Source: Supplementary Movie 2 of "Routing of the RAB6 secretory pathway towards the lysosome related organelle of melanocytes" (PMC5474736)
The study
The authors ask what the small GTPase RAB6 does in pigment cells. In other cell types RAB6 is known on the Golgi apparatus and on Golgi-derived carriers travelling to the cell surface. Melanosomes are the pigment-containing, lysosome-related organelles of melanocytes.

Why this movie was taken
It is part of the basic live description of RAB6 in unperturbed MNT-1 cells, a pigmented human melanoma line, by spinning-disc confocal microscopy. Two separate recordings are stacked, each shown as merged channels. Top: GFP-RAB6 (green) with mCh-VAMP7 (red), a SNARE used as a melanosome marker. Bottom: GFP-RAB6 (green) with mCh-β-tubulin (red), marking microtubules, imaged 24 h after transfection. Caption: one z-stack (0.3 µm), exposure 100-300 ms. The printed clock runs from 00:00 to 00:14, apparently minutes:seconds, over about 20 frames; the format is not stated. Scale bars 10 µm (top) and 5 µm (bottom). An arrowhead may be added by the authors in the bottom panel.

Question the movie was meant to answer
Where is GFP-RAB6 in these cells, do the RAB6-positive structures move, and how do their positions and movements relate to melanosomes and to microtubules?

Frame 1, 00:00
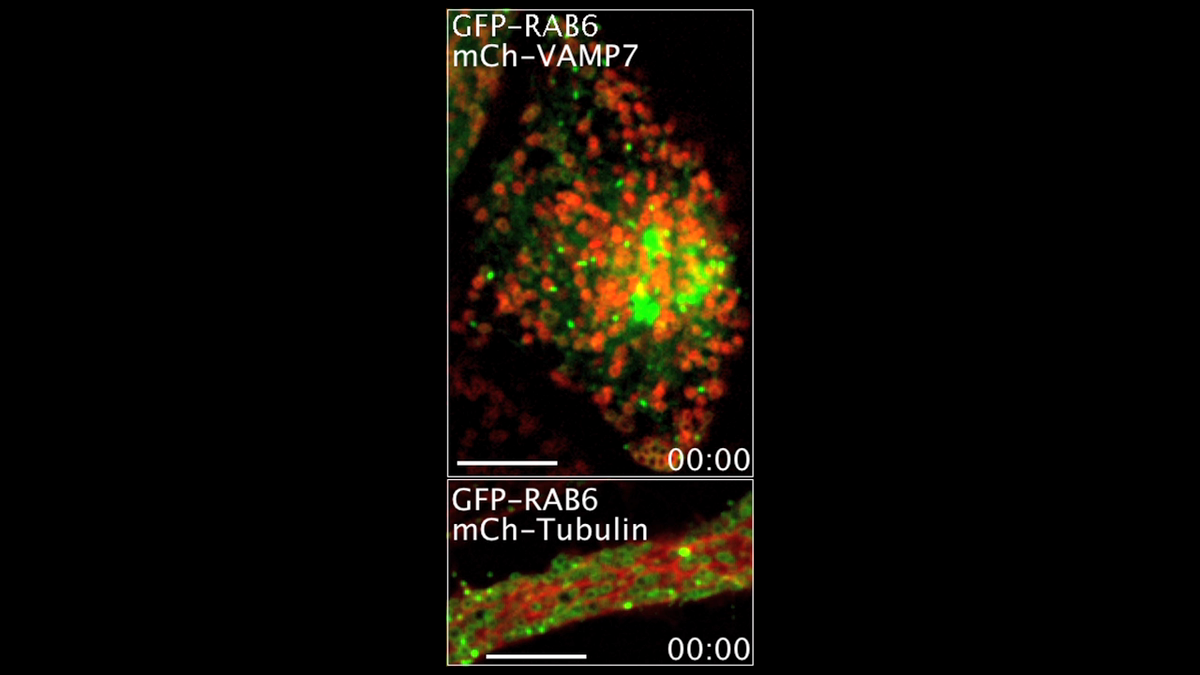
These MNT-1 cells must supply their melanosomes with membrane and cargo while also secreting to the cell surface, and RAB6 may connect the two jobs. As a small GTPase, RAB6 cycles between cytosol and membrane; when GTP-bound it recruits tethers and motor adaptors. In other cells it marks the Golgi and carriers that kinesin pulls along microtubules to the plasma membrane. The movie asks whether the carriers here do likewise, and whether they meet melanosomes.

At the start, RAB6 is concentrated in a few large central patches, probably Golgi stacks, above a dim haze that likely includes cytosolic protein. Bright puncta, some elongated, lie out through the cytoplasm as candidate carriers. VAMP7 labels a crowd of roughly micrometre-sized organelles, several resolved as rings, as expected for a membrane SNARE around a pigment-filled lumen. Some RAB6 puncta sit against them, but in such a packed cell proximity could be chance.

In the other cell, microtubules run lengthwise through a narrow process, offering tracks. RAB6 there forms puncta and also outlines dark, round bodies, probably melanosomes; RAB6 could be on their membranes, or cytosolic RAB6 could simply be excluded from them. A single frame cannot show transport.

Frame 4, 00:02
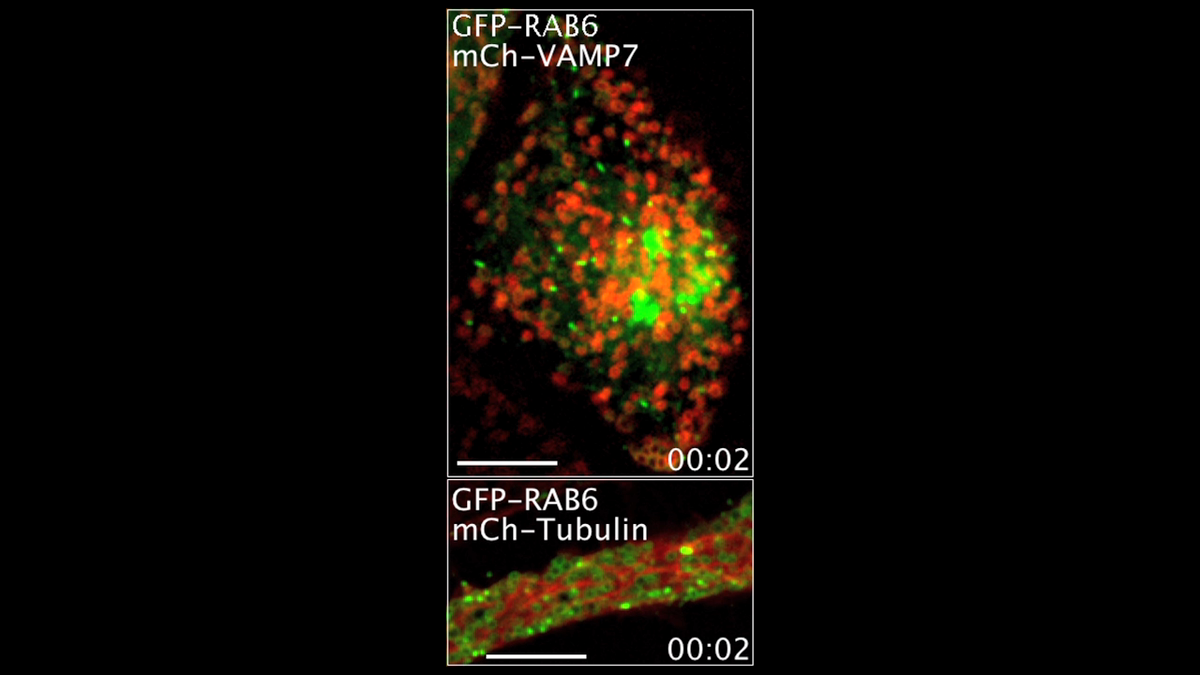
The cell is now visibly transporting RAB6-coated carriers. One RAB6 structure, starting about 5 µm from the nearest central patch, heads away from it toward the cell edge, turning and stretching along its path. It covers about 2.6 µm in 2.3 s if the clock reads seconds, a pace near 1 µm/s that fits motor-driven transport on microtubules better than diffusion. A second, near the cell margin, also elongates and moves outward by about 1.5 µm. Both directions suit kinesin, but tracks and motors are unlabelled here. The central patches hold their place and shape, supporting the Golgi reading.

Other RAB6 puncta stay put, some beside VAMP7 organelles, which themselves shift little. The moving carriers are therefore not riding on melanosomes, while the paused ones could be docked or simply idle.

In the process, the brightest RAB6 structure stretches for a moment roughly along the microtubules, then is compact again, without net travel. A brief pull by a motor could do this, but so could a small change of focus. RAB6 still outlines the dark bodies, leaving membrane association versus exclusion unresolved.

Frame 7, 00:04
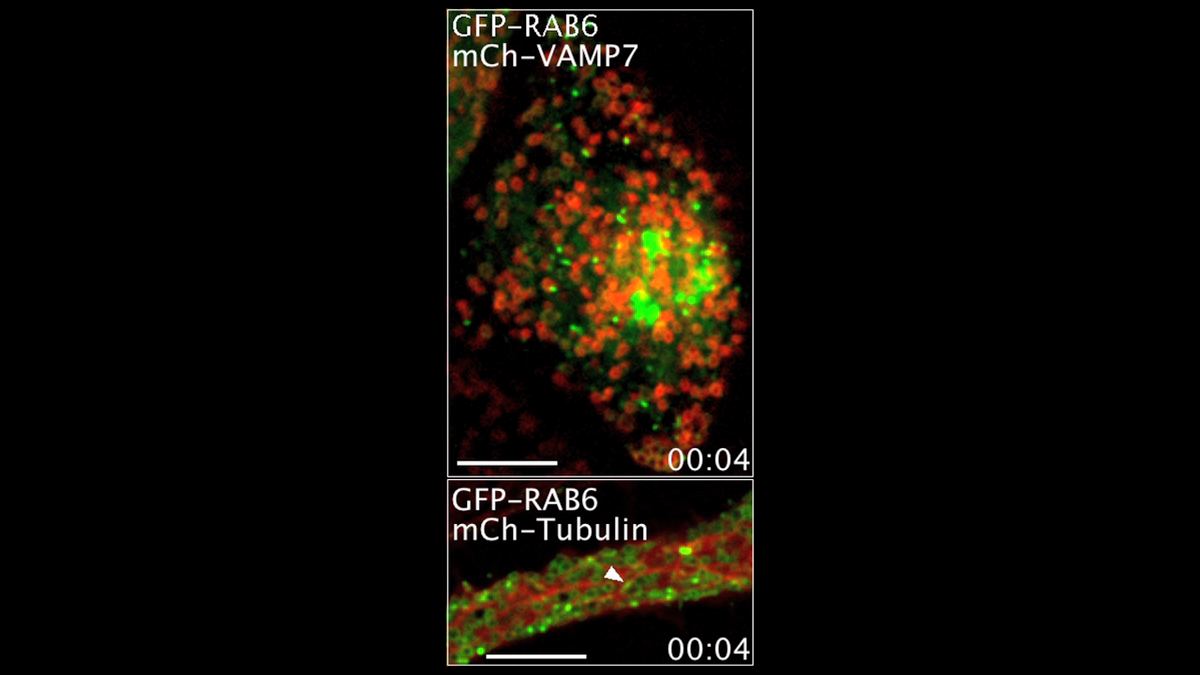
RAB6 carriers are moving in bursts, each following its own path. The one that was already heading away from the central patches runs on toward the cell edge, stalls completely for a moment, then moves again, covering about 2 µm in 2.3 s. A rod-shaped carrier creeps, then jumps outward. This stop-and-go motion suits motors that engage and release, and melanosomes could be obstacles. The carrier at the cell margin also continues outward and then fades at the edge; it may have fused with the plasma membrane or left the focal plane. Another punctum runs nearly 3 µm past a patch and ends next to an elongated carrier; whether they merely meet or fuse is unresolved.

Other puncta hold their place, one beside a VAMP7 ring throughout, which is compatible with tethering there but does not prove it.

In the process, the authors' arrowhead follows a faint RAB6 structure along a microtubule bundle for roughly 2.2 µm in under 2 s, the first direct sign here that microtubules serve as tracks. Without known microtubule polarity, kinesin and dynein both remain possible. The brightest structure still does not travel although microtubules lie around it, so it may be anchored or lack an engaged motor.

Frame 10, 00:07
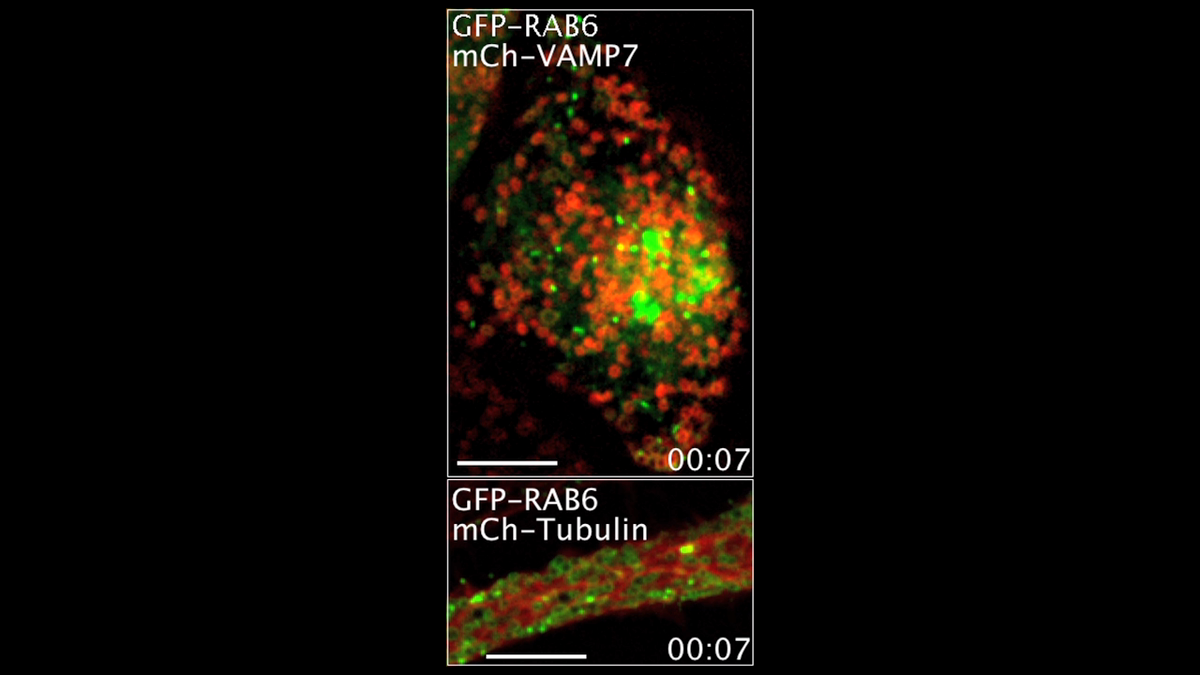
The cell now shows a sustained long-range run. The RAB6 carrier that had been moving in bursts since the start travels outward another 4.4 µm in about 2.3 s on a gently curving path, stretched along its direction of travel, and passes alongside a VAMP7 organelle without stopping. It has now covered about 9 µm in all. Such persistence, near 1.9 µm/s, fits processive motor transport, probably kinesin; RAB6 carriers in HeLa cells run in a slower group near 1.2 and a faster one near 1.7 µm/s (PMC7710357). Another carrier flanking the patches advances about 1.6 µm the same way and slows, while the elongated one beside a patch pivots without leaving, perhaps held at one point. A new punctum also appears beside that patch; it could have budded from the Golgi or entered the focal plane.

The RAB6 punctum near the peripheral melanosomes stays fixed while neighbouring VAMP7 organelles shift slightly, so its anchor need not be a melanosome.

In the process, the arrowhead advances another 2 µm or so in under 2 s along the microtubules, then is withdrawn. A RAB6 punctum remains about 0.3 µm behind its last position, so the carrier has probably paused. The brightest structure still stays put.

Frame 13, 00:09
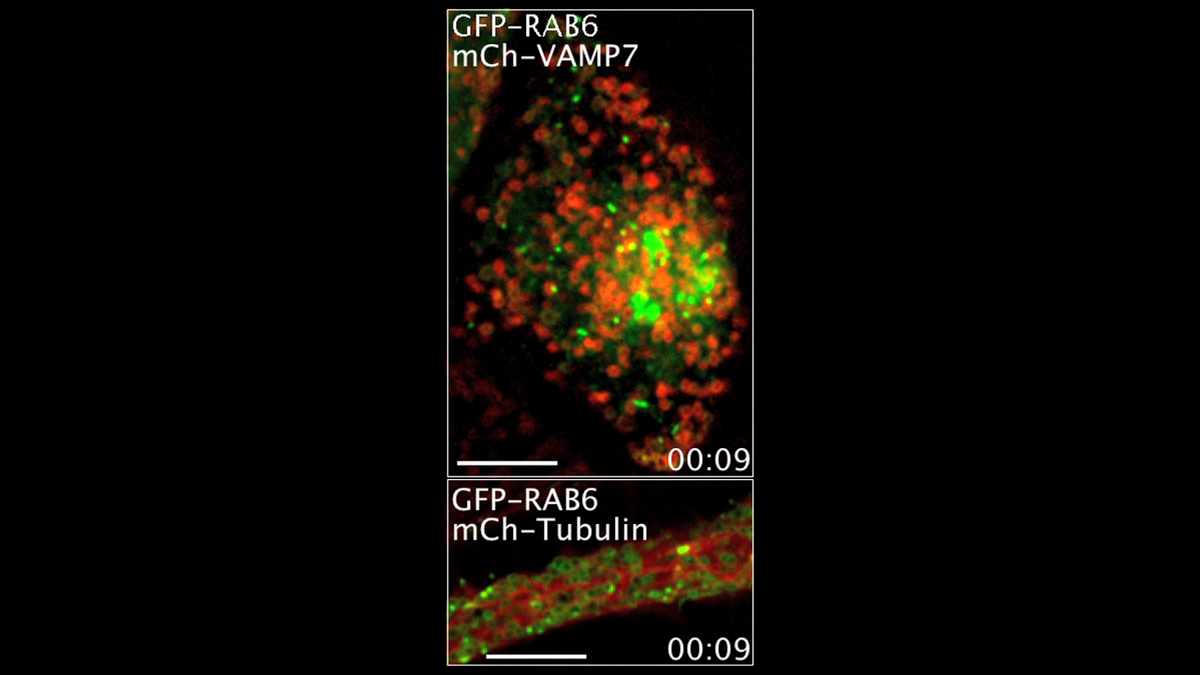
The cell keeps sending RAB6 carriers away from the central patches. An elongated carrier beside one patch moves off steadily, pointing along its path, and covers about 1.4 µm in 2 s. It is probably the one I described as pivoting, so any hold on it was temporary. The newly appeared punctum also leaves, travelling just over 1 µm, and another appears near where it started. Repeated budding from one Golgi site could explain this, but so could arrivals from another focal plane.

The long-range carrier ends its run at a RAB6 punctum parked near the cell tip. For one frame they form a single brighter spot, which then returns to its earlier brightness, so the newcomer is lost from view: fusion with the plasma membrane or a change of focus are both possible. At the opposite pole a carrier runs into another parked one, and the joint structure keeps roughly their combined signal, as merging or stacking would give. A further outward carrier dims and disappears.

One RAB6 punctum stays at the edge of a VAMP7 ring, without showing cargo transfer.

In the process, the punctum at the arrowhead's last position moves about 1.2 µm back along the microtubules, opposite to the run it probably made. Carriers here can apparently reverse. The brightest structure remains nearly stationary.

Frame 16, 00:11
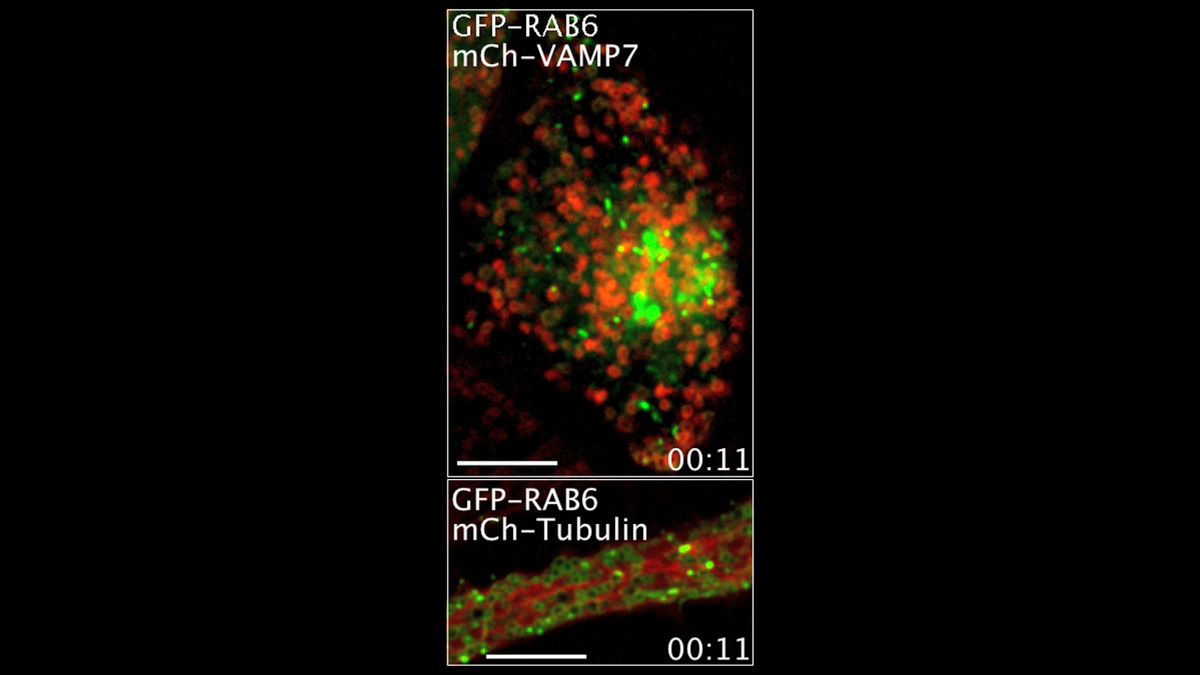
The cell keeps exporting RAB6 carriers, but their motion is again a mix of runs and pauses. A punctum near the cell margin, followed tentatively, skirts the VAMP7 organelles away from the Golgi-like patches, covering about 2.7 µm in 2 s before slowing. Beside the exporting patch, a short rod appears about 1 µm farther out, probably a punctum that stayed close and then jumped, and for one frame another rod projects from the end of the patch itself, as a budding tubule would. The carrier that had left steadily now advances only about 0.5 µm and turns, as if changing track or meeting an obstacle. A further punctum stretches into a rod that reaches toward the patch, so not all motion is outward.

The punctum on the VAMP7 ring keeps its place but begins to dim, while the ring itself shifts about 0.6 µm beneath it. The two no longer move as one, which weakens the case for tethering to that melanosome.

In the process, the carrier that turned back continues its return, about 1.2 µm and slowing. Farther along, a bright RAB6 structure suddenly appears, perhaps entering the focal plane, and moves about 0.6 µm the opposite way. The brightest structure remains parked, and RAB6 still outlines the dark bodies.

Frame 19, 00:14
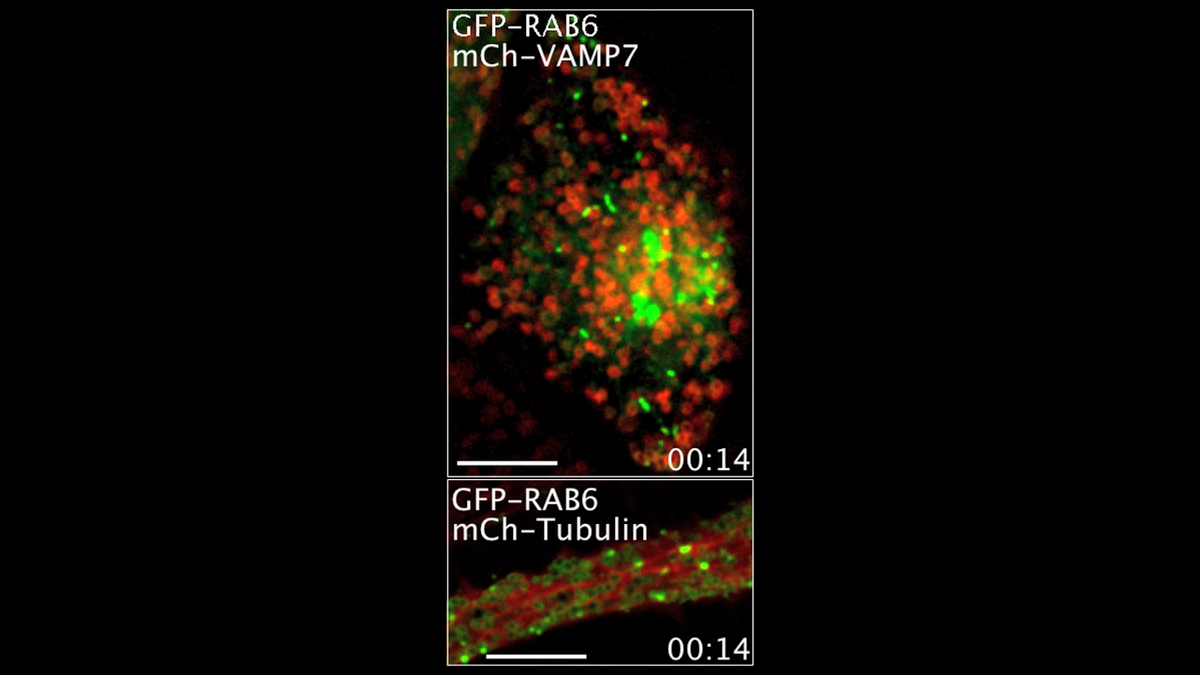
RAB6 carriers now meet one another as well as run outward. The short rod that recently jumped from the patch travels about 1.3 µm in under 1 s to the stalled, turned carrier, and the two stay end to end as one bent structure. Fusion, or queuing on a shared track, could explain this. Beside them another RAB6 tubule appears, shifts about 1 µm and curves over a VAMP7 organelle, the closest moving contact so far, without visible transfer. A further carrier, possibly the rod that projected from the patch, threads outward between melanosomes, about 2.5 µm in under 2 s.

The rod beside the patch shortens back into it, a short inward return. The punctum on the VAMP7 ring fades out and is gone by 00:13, while its melanosome stays in view and moves on about 1 µm. Other parked puncta keep their brightness, so bleaching is unlikely; detachment, loss of RAB6 or local loss of focus could each explain it, and delivery cannot be told apart.

In the process, two RAB6 carriers move just over 1 µm in opposite directions along neighbouring microtubules. Opposing motors, or microtubules of mixed polarity, would allow this. Another structure near one edge slides about 0.7 µm, while the brightest stays parked.

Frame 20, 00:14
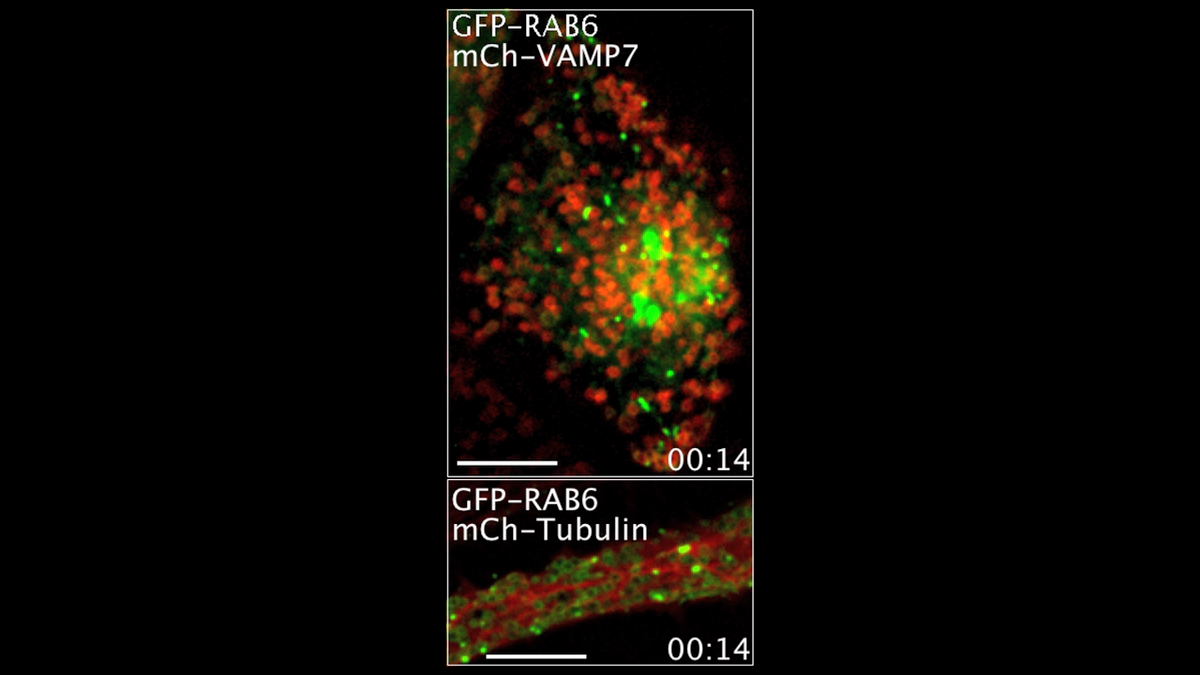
Two RAB6 carriers that had met now part, and one reverses. The inner half of the bent structure moves about 1.4 µm back toward the patch it came from in less than a second, while its partner stays. Each emerges about as bright as before the meeting, so the rods probably only touched, although fusion followed by fission remains possible. This is the clearest inward run so far among the melanosomes. Dynein could drive the return, as proposed for backward runs of RAB6 carriers in HeLa cells (PMC7710357), or kinesin on an oppositely oriented microtubule.

The tubule over the VAMP7 organelle now forms a short crescent along its side. This continued contact suggests docking, but lasts too briefly here to prove it and shows no cargo transfer. A RAB6 punctum also appears just off the patch, perhaps budding or entering focus.

In the process, one of the two opposed carriers advances another 0.5 µm and the other is lost from view. A bright RAB6 structure shifts about 0.4 µm along the microtubules and the brightest stays parked. Overall, RAB6 carriers move mainly outward in the cell body but can reverse, and some linger at melanosomes for seconds; delivery into them remains unproven.

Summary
RAB6 marks stable membrane patches, probably Golgi, and mobile carriers that link this central region with the periphery of MNT-1 cells. The patches hold their place from 00:00 to 00:14, while puncta and short rods move through cytoplasm crowded with VAMP7-positive melanosomes. Most tracked carriers in the cell body go outward in bursts. If the clock reads seconds, one carrier covers about 10 µm from 00:00 to 00:07, stalling once near 00:03 and then reaching almost 2 µm/s, which fits microtubule motors better than diffusion; it ends at a RAB6 punctum parked near the cell tip. In the process, a RAB6 structure follows microtubules for about 4.5 µm from 00:03 to 00:06, then probably reverses, and two carriers move in opposite directions from 00:11 to 00:14. Around 00:07-00:09, new puncta leave one patch, possibly by budding. Near 00:14, two carriers that had met part, and one travels back inward. Melanosomes shift much less. One RAB6 punctum sits beside a melanosome for about 11 s, then dims and is gone by 00:13. This suggests carriers that run, pause, reverse and perhaps dock, but neither cargo delivery nor fusion was shown, and motors were not labelled.

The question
The movie answers partly. It clearly shows RAB6 on central Golgi-like patches and peripheral puncta (all frames), with many puncta moving; without a Golgi marker, the patches' identity remains inferred. The microtubule relation is moderately supported: the arrowhead structure runs along a bundle, and later carriers follow the same array in both directions, but other RAB6 structures there stay parked. The melanosome relation is suggestive: a punctum stays at a VAMP7 ring for most of the movie, but the ring slides past it before it fades, and a carrier curves along another near 00:14. In such crowding, one plane cannot separate docking from chance proximity, and nothing shows transfer. In another recording from the study (Supplementary Movie 5), a RAB6 structure stays on one VAMP7 organelle from about 00:11 to 00:30, so longer contacts do occur. Microtubule dependence would need depolymerisation, and direction needs polarity markers.

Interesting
First, RAB6 outlines dark, round bodies in the process throughout. It may sit on melanosome membranes, although exclusion of cytosolic RAB6 by pigment-filled lumens would look similar. The outlines are clear; their meaning is uncertain. Compare GTP-locked and GDP-locked RAB6, soluble GFP and immunogold labelling.

Second, these bodies lie largely in bands flanking the microtubule-rich core, while carriers run both ways between them. Melanosomes could be held near cortical actin, as known in melanocytes through RAB27A, melanophilin and myosin Va (PMC9120966), leaving the core free for transport. Confidence is moderate for the arrangement in this one process and low for the cause. Label actin, microtubule plus ends and a melanosome marker, then deplete myosin Va.

Third, carriers meet with different outcomes. Two rods join end to end near 00:13, then separate about as bright as before, so lasting exchange is unlikely; at one cell pole, a carrier that reaches a parked one at 00:09 is not seen to leave, and the joint structure keeps roughly their combined signal. Some contacts may be queues on a shared track and others true fusion. The contacts are fairly secure, fusion is not. Use photoactivatable RAB6 or cargo with faster volumetric imaging, and perturb kinesin and dynein separately.

